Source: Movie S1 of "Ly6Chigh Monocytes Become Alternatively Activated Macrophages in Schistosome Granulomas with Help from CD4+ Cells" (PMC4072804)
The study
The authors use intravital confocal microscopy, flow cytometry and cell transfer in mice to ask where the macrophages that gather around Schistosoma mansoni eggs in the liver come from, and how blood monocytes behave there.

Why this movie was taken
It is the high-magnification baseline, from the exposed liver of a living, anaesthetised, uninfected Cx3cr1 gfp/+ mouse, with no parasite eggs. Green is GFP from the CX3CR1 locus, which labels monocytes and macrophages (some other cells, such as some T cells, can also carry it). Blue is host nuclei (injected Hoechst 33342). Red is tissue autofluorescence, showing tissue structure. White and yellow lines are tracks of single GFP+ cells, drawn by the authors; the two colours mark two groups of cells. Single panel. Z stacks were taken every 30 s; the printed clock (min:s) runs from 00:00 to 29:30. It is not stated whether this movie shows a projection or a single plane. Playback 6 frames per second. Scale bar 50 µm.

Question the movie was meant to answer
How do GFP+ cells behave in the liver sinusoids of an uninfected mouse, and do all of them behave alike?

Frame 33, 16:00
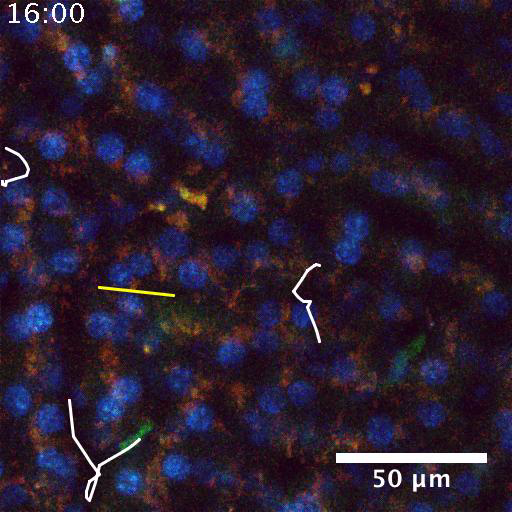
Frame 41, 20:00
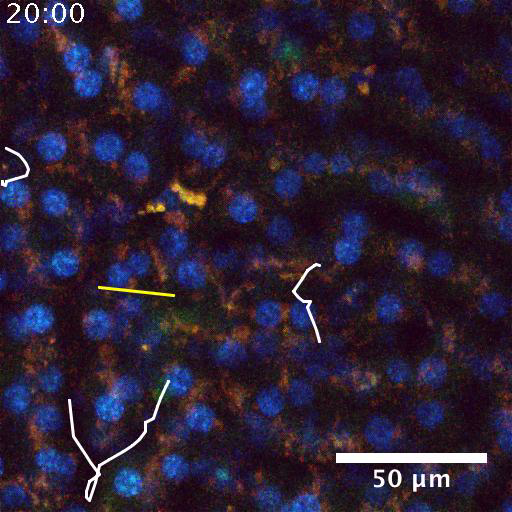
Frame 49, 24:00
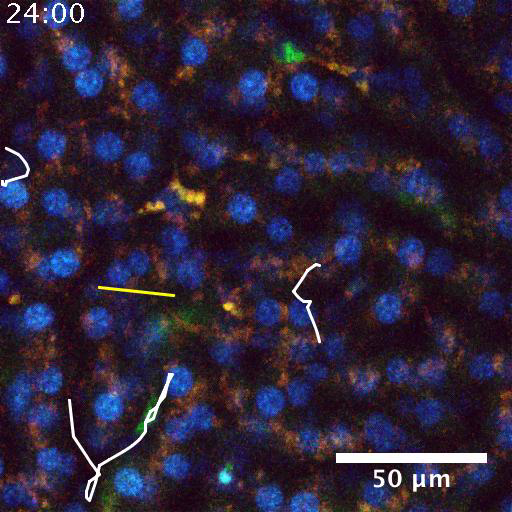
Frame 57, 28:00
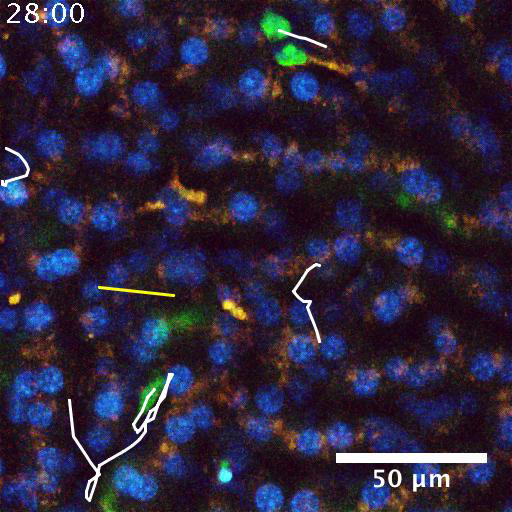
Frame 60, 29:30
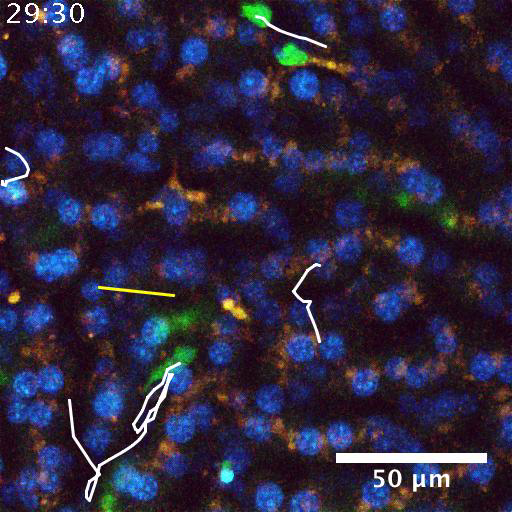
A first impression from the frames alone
Stationary GFP+ cells become visible together as depth drifts, suggesting layering by depth, possibly capsular or subcapsular macrophages. Seen: early on nearly all clear GFP+ cells move. After about 20:00 several non-moving GFP+ bodies brighten at separate places while nuclei, chromatin texture and autofluorescent bodies sharpen. Established: in other work mouse liver has a CX3CR1+ macrophage population in the capsule, distinct from Kupffer cells that express little CX3CR1. Inference: if the focus drifted toward the surface, the stationary cells could be a resident superficial layer and the crawlers the intravascular one. The apparent mixture of behaviours would then be partly spatial. The drift direction is not given.

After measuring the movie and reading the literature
Still liver immune cells appear as focus drifts
In one movie of a healthy mouse liver, six non-moving fluorescent bodies came into view because the focus slid by roughly one nucleus diameter, while two moving cells stayed visible beside them; whether still cells are really commoner at that depth, and whether they belong to the liver capsule, was not tested.

The tests that would settle the first reader's idea, speed against distance from the capsule and stains for cell identity, need raw stacks or tissue and could not be run. What follows separates what is seen from what is guessed.

Seen: the imaged plane moves. Nuclear sharpness doubles, and only 29% of 96 starting nuclei are still in place at the end, although the tissue does not shift sideways by more than about a pixel. From nuclear size I infer a slide of about 6-8 um. Six of six chosen still bodies brighten where they stand, with no approach track to any of them. Autofluorescent bodies behave likewise. The still cells were therefore most likely uncovered, not newly arrived. They do not appear as one event: half-rise spans frames 46 to 54, and one patch was faint from the start.

The first reader's contrast also holds up as a count. In frames 1-20 about seven of seven clear bodies move; in frames 47-60 two move and six do not. This speaks against a fully even mixture and leaves a partial depth difference open. It is one field, though, and still cells are clumped in the second uninfected movie, so chance clumping would look the same.

A clean split into a still layer and a moving layer is not supported. The two late crawlers share the section with the still cells, and one passes beside the angular cell with similar brightness and edge sharpness. The other crawler is somewhat softer than the sharpest still cells and its brightness goes up and down, so depth offsets of a few micrometres cannot be excluded.

The capsule is an untested guess. The last plane still shows round nuclei and sinusoidal lanes and no sheet of flat nuclei, but I had no capsule image to prove I would recognise one. Drift toward the surface is inferred from brightening.

S2, a projection, shows branched still cells and crawlers together from frame 1. Its still blobs also increase as it brightens, 27 to 39, a biased count.

The paper prints the still cells in Figs 3A and 4A without tracks and describes only crawling and fast cells in uninfected liver. The nearest paper, PMC10945343, reports still parenchymal and mobile vascular cells with the same reporter, control liver included. CX3CR1-high macrophages near the capsule and around vessels are known too (PMC6759814). What is left is a caution: with this drift, the movie cannot say what fraction of cells moves.

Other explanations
1. Capsular or subcapsular layer: about 8%. For: brightening fits moving shallower, stack at most 20 um thick, CX3CR1-high capsular cells known, and the early/late composition contrast. Against: round nuclei 7-8 um wide and sinusoidal lanes at frame 60, no sheet of flat nuclei; elongated-nucleus fraction 0.10, 0.24, 0.16 shows no steady trend, though it is higher late than early. No capsule image was available as a positive control, so this absence is weak. A strictly capsular reading also conflicts with 2 of 8 late crawlers.
2. Partial depth gradient in parenchyma (more sessile cells at the later depth): about 12%; overlaps the best explanation. For: 0 of about 7 versus 6 of 8. Against: one field, clumped cells, mixed plane.
3. Cells newly arrived and arrested: about 5% for most bodies. For: late arrivals do occur (top crawler). Against: no approach track to any of 6 bodies in the maps, in-place rise over many frames. A track outside the plane would be missed.
4. Staining, gain or bleed-through alone: about 2%. Blue mean rises in 4 of 4 movies, so loading may contribute, and several cyan spots are nuclei. Against: nuclear turnover.
5. Dying cell for the compact body with its small bright nucleus: possible for that one body, not tested.

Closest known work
Nearest: PMC10945343 (opened). Same reporter, intravital liver with an oil-treated control group: 'interacting' cells with still somas in parenchyma and 'mobile' cells almost all in vessels. Same still/moving split. Differs: no focus drift or depth comparison in the passages read. Left as new: only an untested depth difference.
PMC6759814 (opened): steady-state Cx3cr1-high macrophages near Glisson's capsule and around vessels inside the liver; no movement in passages read.
PMC6877662 (opened): review; capsular macrophages CX3CR1++, Kupffer cells CX3CR1-negative; cites Sierro 2017 and David 2016, which I did not open.
PMC9330531 (opened): mentions CX3CR1+ dendritic cells under mesothelium and CX3CR1+ capsular macrophages; cleared-lobe imaging.
PMC4403526 (opened): CX3CR1 marks monocytes and type 2 dendritic cells in liver.

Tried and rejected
Lateral drift, local warp and repeated frames: none large enough. Pure brightening: rejected by nuclear turnover. Correlation of GFP with sharpness (r 0.87-0.92) is not used as proof, since any two rising trends correlate. S2 late sites: 32 of 34 brighter late, 16 already bright early; sites were picked on late brightness and some are track remnants or slow crawlers, so it is biased. Automatic tracking of the top crawler held the static neighbour until frame 56; I used images and a check instead. My first reading of an early static body at (107,51) was wrong: it moves. Not possible: true z, drift direction, markers.

